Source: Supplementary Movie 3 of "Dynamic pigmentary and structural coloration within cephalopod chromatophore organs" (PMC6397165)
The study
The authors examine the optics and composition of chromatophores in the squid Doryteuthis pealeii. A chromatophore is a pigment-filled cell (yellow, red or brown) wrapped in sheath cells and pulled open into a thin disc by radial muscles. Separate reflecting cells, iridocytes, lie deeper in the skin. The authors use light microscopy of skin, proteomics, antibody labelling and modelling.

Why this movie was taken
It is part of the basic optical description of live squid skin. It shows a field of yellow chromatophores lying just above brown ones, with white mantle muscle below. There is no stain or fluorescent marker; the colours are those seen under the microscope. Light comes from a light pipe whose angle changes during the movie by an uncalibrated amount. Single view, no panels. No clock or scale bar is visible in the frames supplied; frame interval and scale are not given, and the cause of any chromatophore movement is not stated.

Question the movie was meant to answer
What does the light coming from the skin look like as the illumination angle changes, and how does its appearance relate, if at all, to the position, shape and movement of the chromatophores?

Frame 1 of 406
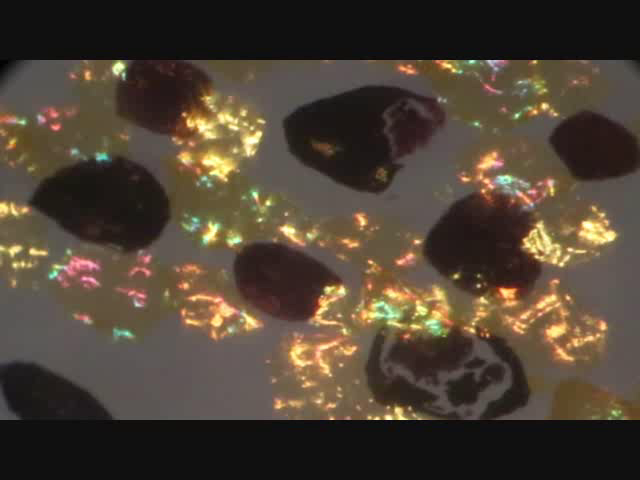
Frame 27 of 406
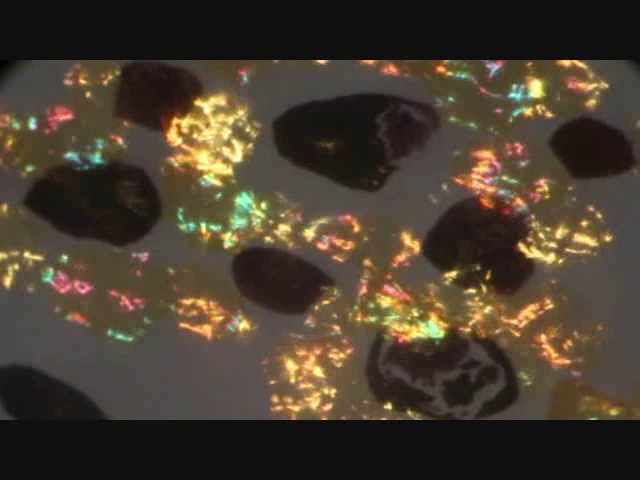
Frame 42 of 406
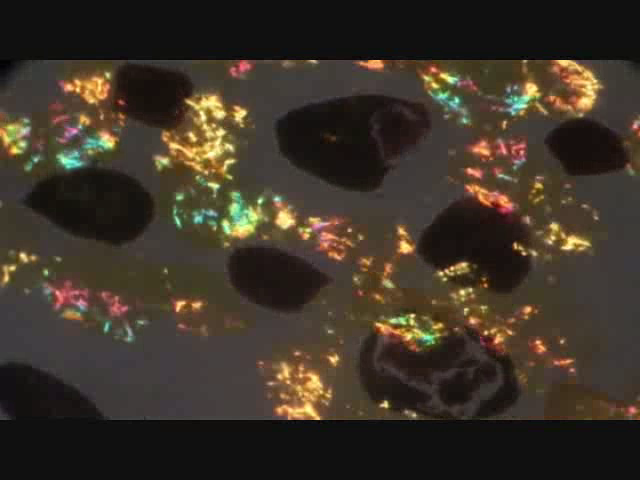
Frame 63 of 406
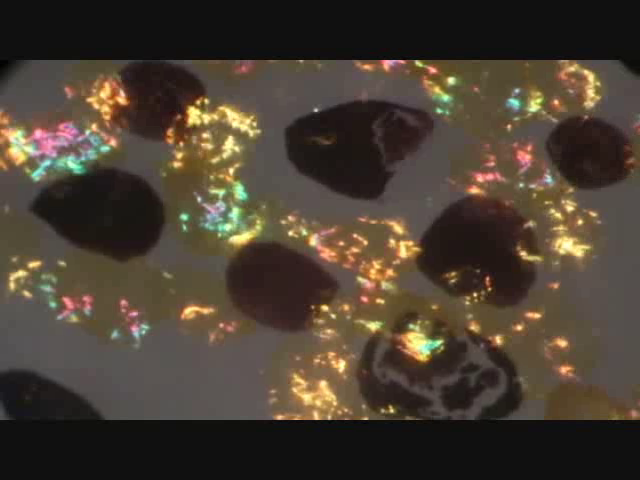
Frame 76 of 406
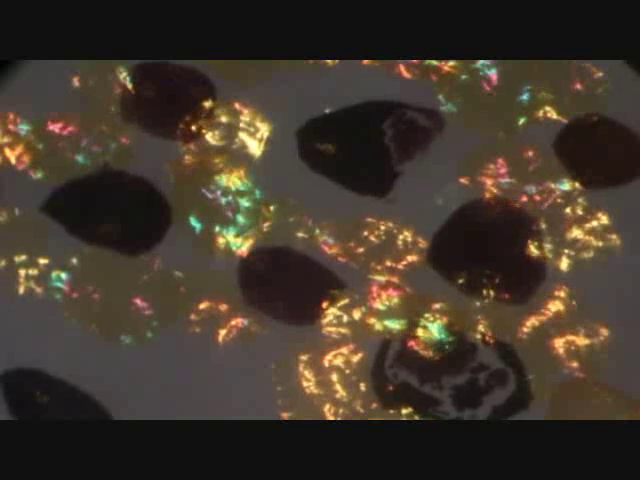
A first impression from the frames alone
Structural-colour glitter maps onto the yellow chromatophores and shines in front of brown pigment, so the pigment organ itself may be a reflector. Seen: multi-hued glints sit almost entirely within yellow cell areas, are nearly absent from the bare skin between, and stay bright gold or green where they cross dense brown pigment. They do not gather inward when brown cells retract or spread when brown cells open. Established: squid iridescence is usually assigned to iridocytes deeper than the chromatophores, and dense brown pigment should block or redden light from below. Inference: many reflectors lie at or above the yellow layer, most simply in the yellow organ's sheath cells, so one organ would combine pigment and interference colour. Yellow outlines hardly change, so attachment to the yellow cell during shape change is not tested here.

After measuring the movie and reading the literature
Squid yellow pigment organs also act as mirrors
In squid skin the rainbow glitter sits on the yellow pigment organs and comes and goes as they open and close, so the organs themselves reflect light; this is the main published result of the paper the movie belongs to.

What cannot be tested here comes first. No movie shows which layer reflects; that rests on the paper's antibody and electron microscopy. And one of the three brown overlaps named by the first reader goes against the claim by eye.

Squid skin makes colour with pigment organs (chromatophores) and with separate reflecting cells (iridocytes) below. The reader saw glitter on yellow chromatophores, shining in front of brown pigment, and proposed that the pigment organ is itself a reflector.

The spatial claim holds. Against a map made from frame 145, when few glints were lit, 81-98% of glint pixels fell in yellow in 43 of 43 sampled frames; yellow is 42% of the field. Random shifts of frame 304 gave 41%, at most 78%, against 88% observed. Up to 13% of glint pixels fell in areas mapped as bare, at frame 304 mostly near yellow edges.

The depth claim is partly right. Gold or green glints lie over two of three named brown cells, right and lower, and cyan ones over a fourth in 4 of 13 frames. Over the right cell they are dimmer but not consistently redder. At the upper-left cell the overlap looks orange and dim when brown opens; measurement was inconclusive. Glints did not grossly follow brown cells, but tracking was noisy.

Yellow outlines hardly change in this movie. Movie 5, with stationary light and four stimulations, supplies the missing test: glint area followed yellow area in 46 of 46 glinting region-events, each r at least 0.50. Sampled closed frames had 0-1 glint pixel. Against a simple rule, 44 of 90 opened region-events did not glint at the peak, perhaps for want of the right angle, and 11 of 46 kept some glint when small. Regions may repeat between epochs, so these are not 90 separate cells. In Movie 2 one followed yellow patch shrank and changed hue as its cell retracted. Movies 1 and 4 agree by eye.

The yellow organ is therefore the likely source (about 93%), probably through reflectin-bearing sheath membranes (about 70%, inferred). The pigment sac surface remains possible.

None of this is new. It is the source paper's title finding, shown in Figs 1-3, with reflectin placed in sheath cells in Fig. 5 and the scheme in Fig. 8. A 2022 review repeats it. What remains is a possible local reversal of layer order, seen at one cell and not established.

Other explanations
1. Iridocytes below the chromatophores, seen through yellow pigment (about 4%). For: iridophores lie below and squid iridescence is usually theirs; a few glints off yellow; one brown cell appears to filter glints. Against: 46 of 46 glinting region-events covary with yellow area under stationary light; green/cyan over brown.
2. Glare from a wet or overlying surface (about 3%). For: specular, angle dependent, only about half of opened yellow regions glint. Against: saturated hues, register per cell, retraction with the cell.
3. Reflection at the pigment sac or granule surface, not sheath membranes (about 23% as the main source; agrees with the organ reading). For: the paper leaves it open. Against: reflectin was in sheath cells and not in granule samples. The movies cannot separate these.
4. Bloom colouring neighbouring pixels yellow: unlikely as main cause in the main movie, because the map came from a different, dim frame. It could inflate the Movie 5 overlap, where yellow was segmented in the same frame.

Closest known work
PMC6397165 (opened): same movie and conclusion, with antibody label and electron microscopy. What is left as new is only numerical overlap and per-region covariation, and the depth cue from brown overlap. PMC9779258 (opened at passages): 2022 review already stating that reflectin-containing sheath cells around the pigment sac can produce structural colours without iridophore-like plates; it adds no test of this movie. PMC9149877 (listed in a check, not opened): review of reflectins and structural coloration. Other searches gave nothing closer.

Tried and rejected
Patch tracking around brown cells gave false 13-20 px matches; only matches above r 0.8 are used, and they allow only a statement about gross motion. The upper-left green/red test failed on alignment in its key frame. Hue constancy in place (circular resultant 0.997 within a location, 0.945 across) is weak because most glints are gold and the light angle is uncalibrated; the caption already says hue stays in a narrow range.

